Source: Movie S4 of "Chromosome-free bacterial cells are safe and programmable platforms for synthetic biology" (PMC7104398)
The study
The authors engineer bacteria to carry an inducible endonuclease, I-CeuI, which recognises a 26-bp site in the 23S rRNA genes (seven sites in the E. coli chromosome). They test what happens to the chromosome and whether cells can run gene circuits carried on plasmids.

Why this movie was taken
It follows DNA stain and a plasmid reporter together in the same living cells. The cells are an E. coli I-CeuI+ Glycolysis+ strain: one plasmid carries I-CeuI (induced by anhydrotetracycline), one carries ten glycolysis genes, and one carries mCherry (induced by erythromycin). The strain design also includes a chromosomal, arabinose-inducible GFP. Cells were stained with DAPI and fixed in place on PBS agar containing inducers for I-CeuI, GFP and mCherry. Blue is DAPI (DNA); red is mCherry. Whether a green channel is included in this file is unsure. Single panel, widefield fluorescence microscope. The methods give one frame every 15 min for about 24 h for videos in general; this file has 44 frames with no printed clock or scale bar in the frames shown.

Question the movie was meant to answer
How do the DAPI and mCherry signals in individual cells behave over time after the inducers are given?

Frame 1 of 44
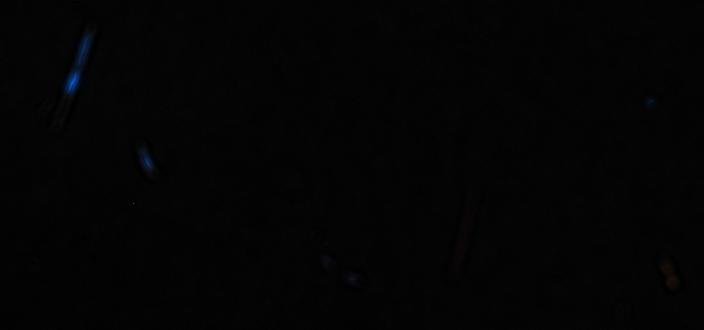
These E. coli carry their genome as a folded, supercoiled nucleoid, and transcription, replication and repair all depend on it staying intact. Anhydrotetracycline in the agar releases I-CeuI, which should cut the chromosome at its seven 23S rRNA sites. In E. coli, RecBCD degrades DNA from broken ends, and repair needs an intact sister copy; if every copy is cut, degradation should win. Plasmids lacking the site should survive, and ribosomes, polymerase and metabolites already made could still express mCherry, with the plasmid-borne glycolysis genes helping to supply ATP. The test is whether DAPI-stained DNA falls while mCherry rises in the same cell.

At the start, several cells still hold stained DNA and almost none shows reporter. One long cell, or a chain of unseparated cells, has a compact, bright DNA mass, a weaker stretch on one side and a nearly DNA-free end on the other; a short cell nearby holds a single central nucleoid. Other cells stain weakly, which may mean less DNA or poor DAPI entry, since live E. coli take the dye up unevenly. Two DAPI-poor cells show a trace of mCherry, probably leaky or early expression, though so faint that autofluorescence is possible. This frame alone cannot show whether cutting has begun.

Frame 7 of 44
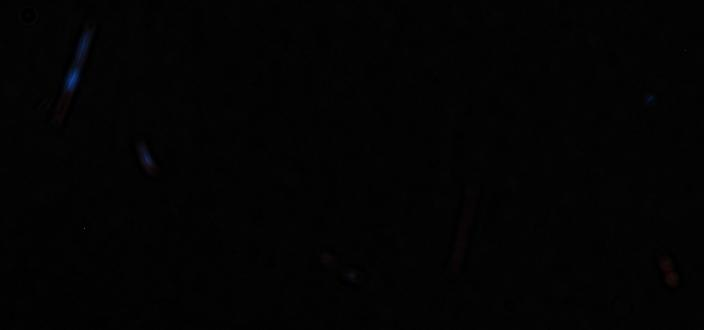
The cells are losing DAPI signal before much reporter has appeared, so this interval reports mainly on the DNA. The compact mass, the weaker stretch of the long cell and the nucleoid of the short cell have each lost a similar share, a little over a quarter. The mass only looks more durable because it started brighter. In the faint pair, weak stain fades too.

mCherry is just emerging. It is easiest to see at the short cell's poles and in the DNA-poor end of the long cell, where no DAPI overlaps it, but reporter alone is about as strong over the rest of the long cell. The protein is therefore probably spread through the whole cytoplasm, as a free protein should be, and working ribosomes and polymerase need not be confined to the DNA-poor end.

The loss fits I-CeuI cutting followed by RecBCD degradation, but equal fractional loss in three places would also follow from bleaching or dye leaving the cells. Against bleaching, a small stained object away from the rods has not dimmed. No cell clearly grows or divides, as expected if replication is blocked, although the nutrient-poor PBS agar would also limit growth.

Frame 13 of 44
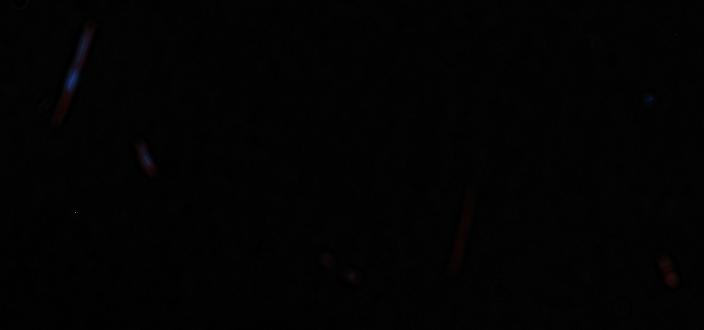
The cells are now making mCherry at a clear rate while their DAPI keeps falling, so transcription and translation run alongside DNA loss. Reporter has more than doubled along the long cell since frame 7, and it is almost equally bright in the DNA-poor end, over the compact mass and along the weaker stretch. That evenness is what a freely diffusing protein gives in one shared cytoplasm, so the long cell is probably a single filament rather than a chain of closed compartments; chain members that happen to match would look the same. The short cell gains mCherry around its dimming nucleoid, and a long DAPI-poor cell becomes visible along its whole length.

The compact mass and the weaker stretch are both down to a little under 60% of their starting DAPI, and the short cell to about 60%. Purified RecBCD unwinds DNA at up to about 1,600 base pairs per second (PMC8980037), so a cut fragment could disappear within minutes. Decline over three hours therefore points to slow I-CeuI induction or cutting, or to degradation that is slower in the cell. Bleaching would also dim all nucleoids alike, but the small stained object away from the rods still has not faded. No cell visibly elongates or divides.

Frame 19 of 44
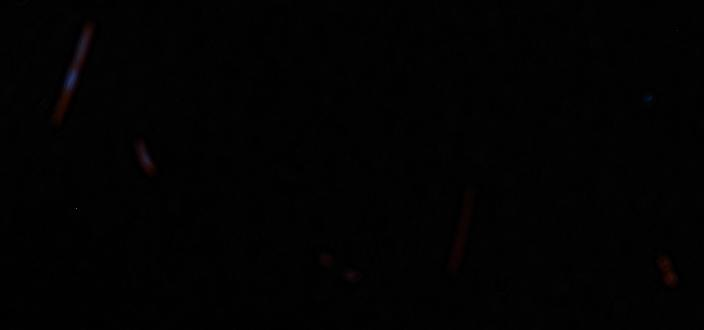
The cells are still making mCherry, and all of them share in it. Reporter nearly doubles in the long cell and rises by roughly 40% in the short cell, the long DAPI-poor cell and the cell at the field's edge; the faint pair gains too. Bacterial mRNAs usually last only minutes, so a gain this sustained implies that plasmid genes are still being transcribed and translated, not just that older mCherry is maturing. Without visible growth, the stable protein is not diluted either. In other work, chromosome-free E. coli minicells also express plasmid-borne reporters when induced (PMC5543166).

Within the long cell, reporter stays even from end to end. The DNA-poor end looks more strongly marked only because no DAPI is mixed in, and this continues to favour one shared cytoplasm.

DNA stain is now falling more slowly. The compact mass and the weaker stretch lose only a few percent of their starting signal over this interval, to just over half of it, and the short cell reaches about half. Probably most of the DNA that can be degraded quickly has gone, or cutting is running down; the stain alone cannot separate these.

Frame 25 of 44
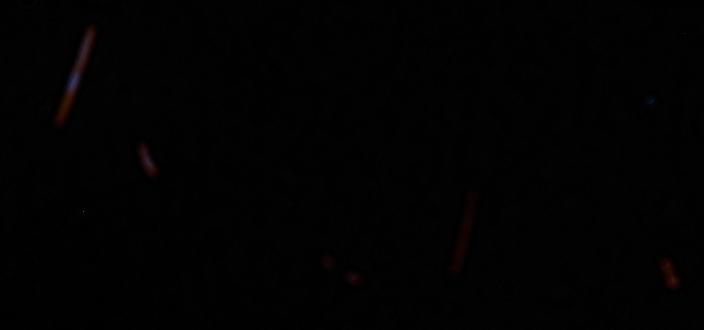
The cells keep accumulating mCherry as their DNA stain levels off. DAPI in the compact mass and the weaker stretch drops only slightly, to about half of its starting value, and the short cell's is already there and holds. The shift in balance toward mCherry therefore now comes almost entirely from new reporter, not from stain fading off reporter already present. If much of the chromosome has been degraded, its promoters and mRNAs no longer compete for RNA polymerase and ribosomes, so plasmid genes may get a larger share. PBS itself supplies no carbon, so this synthesis probably draws on stored or added substrates.

Reporter rises by roughly 40 to 50% along the long cell, equally in both arms and over the mass. The dimmer cells do not lag far behind: the long DAPI-poor cell gains about a third, the faint pair about a quarter to a half and the short cell about a quarter, so expression is slow there but running.

The compact mass neither spreads nor moves. It still holds DNA, although DAPI cannot tell whether that DNA is cut. No cell visibly grows or divides.

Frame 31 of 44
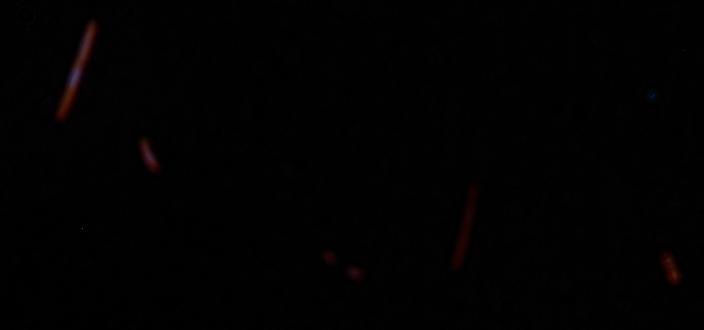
The cells speed up mCherry production. Reporter rises by about half to three-quarters in every cell over this interval, in the long DAPI-poor cell and the faint pair at least as much as in the long and short cells, and the amount added per frame in the long cell is clearly larger than before. Such a common rise suggests that all of these cells have working plasmids, inducer and energy, and differ mainly in level, perhaps through plasmid copy number or ATP supply. The acceleration could come from inducer building up, from plasmid copies increasing, or from ribosomes and polymerase freed from chromosomal genes; the movie does not separate these, and a change in display gain for the reporter cannot be excluded as a part of it.

DNA stain does not fall further. The compact mass, the weaker stretch and the short cell's centre all hold near half of their starting DAPI and keep their positions. Once RecBCD engages a broken end it should degrade DNA quickly, so a lingering core suggests uncut or protected DNA, and part of the residual signal could be plasmid DNA or dye bound weakly to RNA. These cells are therefore expressing mCherry without having cleared their DNA. Still no cell grows or divides.

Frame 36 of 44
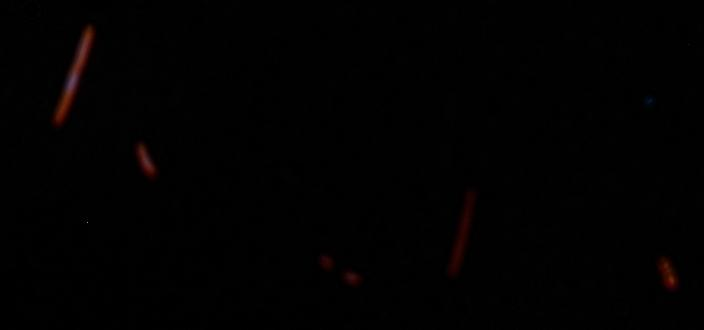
The cells are in their fastest phase of mCherry synthesis so far, more than eight hours in if frames are 15 min apart. Every cell gains about 40 to 55%, including the long DAPI-poor cell and the faint pair, so protein synthesis is not limited to the brightest cells. In the short cell mCherry now dominates along the whole length, the nucleoid region included, as expected of a protein diffusing through one cytoplasm. It dominates because reporter rose; the cell's central DNA stain has hardly changed over this interval. The long cell brightens evenly in both arms and across the mass.

The compact mass keeps its place, its shape and about half of its starting DAPI, while more mCherry overlies it. The three stained regions lost stain by the same fraction earlier and stopped together, so the mass is not especially resistant; it simply began with more stain. Their shared plateau is hard to explain by steady bleaching.

The cell at the field's edge has two lobes with a shallow dip between them, which were already visible at the start. Its uneven signal probably follows this shape, perhaps a division that stalled, though aggregates are possible. No cell visibly grows, divides or lyses.

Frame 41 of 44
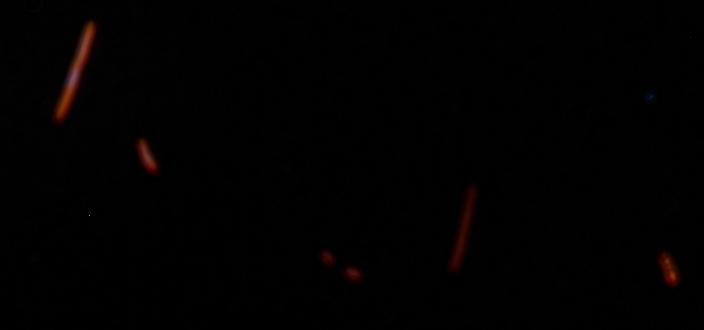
The cells go on making mCherry at an undiminished pace about ten hours in, if frames are 15 min apart. Reporter rises by about 30% in every cell, and the long cell adds as much signal per frame as in the interval before. For a stable protein in cells that do not grow, a straight-line rise means roughly constant net production, so ATP, amino acids, plasmid templates and ribosomes are apparently not yet running out. The plasmid-borne glycolysis genes are meant to help with this, but the movie has no strain without them to compare.

DNA stain is unchanged within the noise: the compact mass still holds about half of its starting DAPI, with more mCherry over it. mCherry is nearly equal in the two arms and over the mass, so the sharp change in appearance at the mass is the edge of a nucleoid within one cytoplasm and gives no evidence of a septum. The warmer hue of the DNA-poor end goes with mCherry brightness in much the same way in the other cells once DAPI is allowed for, so it gives no sign of separate GFP.

The two-lobed cell at the edge keeps its uneven pattern. No cell visibly grows, divides or lyses, so envelopes still retain the protein.

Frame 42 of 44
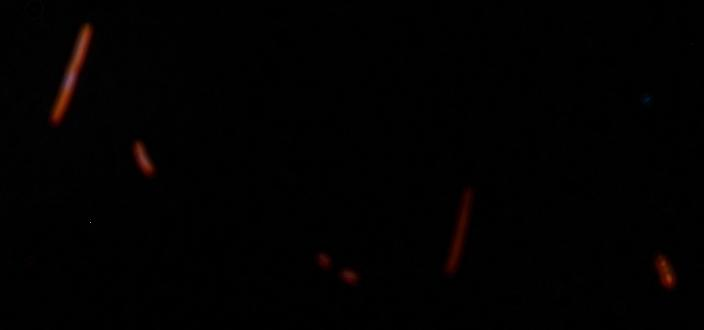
The cells are still producing mCherry in this single interval, probably 15 minutes. Each of them brightens by a few percent, about 5% in the long and short cells, which is too little to notice by eye but equals the step the long cell has been adding in each frame. The steady look is therefore not a plateau: against a large stock of stable protein, a constant synthesis rate gives an ever smaller relative gain. Because every cell rises together, a small change in lamp output or focus could fake one such step, but not the unbroken run of them, and this suggests the cells remain energised as well as closed.

The compact mass keeps its DAPI and its place in the long cell, so no sudden DNA loss occurs here. mCherry is similar in the two arms flanking it, as expected within one shared cytoplasm. The short cell has mCherry along its whole length, with weak residual DAPI centrally. All cells shift together, which is stage drift rather than motility, and none grows or divides.

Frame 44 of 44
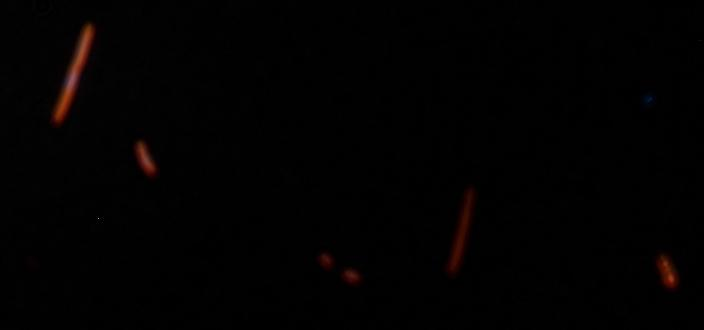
The cells are still accumulating mCherry when the movie ends, about 10.75 hours in if frames are 15 min apart. Over these last two intervals reporter rises by about 10% or slightly more in every cell, with no sign of levelling. DAPI looks brighter in the last frame, but it does so everywhere, in the small stained object away from the rods too, so this is an imaging change and not new DNA. None of the cells grows, divides or lyses.

The long cell still holds its compact DAPI-stained mass between two equally mCherry-filled arms, and the short cell keeps DAPI centrally under reporter along its length. Residual DAPI in the arm beyond the mass by itself explains much of why the two arms differ in hue.

Overall, stained DNA fell by about half in the first four to five hours and then held, while mCherry rose throughout; about four-fifths of the final reporter in the long cell was made after the DNA stain had nearly levelled. That order fits I-CeuI and RecBCD removing chromosome but sparing plasmids and ribosomes. In the paper's I-CeuI-negative movie, cells keep their DAPI, and here the stained object does too, so bleaching is unlikely to be the main cause. The remaining mass still shows that clearance was incomplete.

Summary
The engineered E. coli carry I-CeuI, which cuts 23S rRNA genes. RecBCD is known to degrade DNA from broken ends, while plasmids lacking the site should survive and feed existing polymerase and ribosomes. Times assume 15 min per frame. At the start, a long cell held a compact nucleoid with a weaker DNA stretch, and a short cell held one central nucleoid; almost no mCherry was visible. DAPI fell first: by 1.5 h (frame 7) it was down by over a quarter, by 3 h (frame 13) to nearly 60%, and by 4.5 to 6 h (frames 19 to 25) to about half, where it stayed. mCherry emerged around frame 7, was clear by frame 13 in the long cells and the short cell, and then rose in every cell, including the long DAPI-poor cell and the faint pair. The rise sped up around frames 25 to 31 and continued at a nearly constant pace to 10.75 h, without a plateau. Reporter was even along the long cell, so it behaves as one cytoplasm. No cell visibly grew, divided or lysed.

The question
DAPI falls and mCherry rises in the same cells, but not in step: DAPI loss belongs to the first four to five hours, while about four-fifths of the final mCherry in the long cell is made afterwards. The long and the short cell show this best, in frames 1, 13, 25 and 44. In DAPI-poor cells the movie shows mainly the mCherry rise. Bleaching is unlikely to explain the DAPI loss: a stained object in this field does not dim, and in the paper's I-CeuI-negative movie cells keep their DAPI, though exposures may differ. The paper describes chromosome-free cells that then make mCherry; in the two well-stained cells here about half of the stain remains, so they are expressing after partial, not shown complete, DNA loss. In the paper's own I-CeuI DAPI movie the loss goes further, to between about 15 and 40% at the same frame number. Reporter begins rising while DAPI is still falling, so expression does not wait for clearance. The few cells shown cannot give a population rate.

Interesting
First, three stained regions, the compact mass, the weaker stretch and the short cell's nucleoid, lose DAPI by the same fraction and stop together at about half. Neither steady bleaching nor chance cutting of separate nucleoids predicts this readily. Cutting or degradation may have run down in all of them at once, or the remaining signal may be plasmid, protected DNA or RNA-bound dye. The shared time course is clear, its cause is not; tag several chromosomal loci and measure DNA content in the same cells.

Second, mCherry synthesis speeds up after DAPI has levelled, in all cells together, and does not slow by the end. Freed ribosomes, inducer build-up or more plasmid copies are possible, and a display-gain change could add to the acceleration. Confidence is moderate; compare with a strain lacking the glycolysis plasmid and with raw intensities, and follow ATP with a sensor.

Third, the cell at the field's edge is two-lobed from the first frame, and its uneven mCherry mostly follows the lobes, so a stalled division is more likely than my reading of it as damage. Aggregates remain possible; test with an FtsZ or membrane marker and an IbpA aggregate marker.

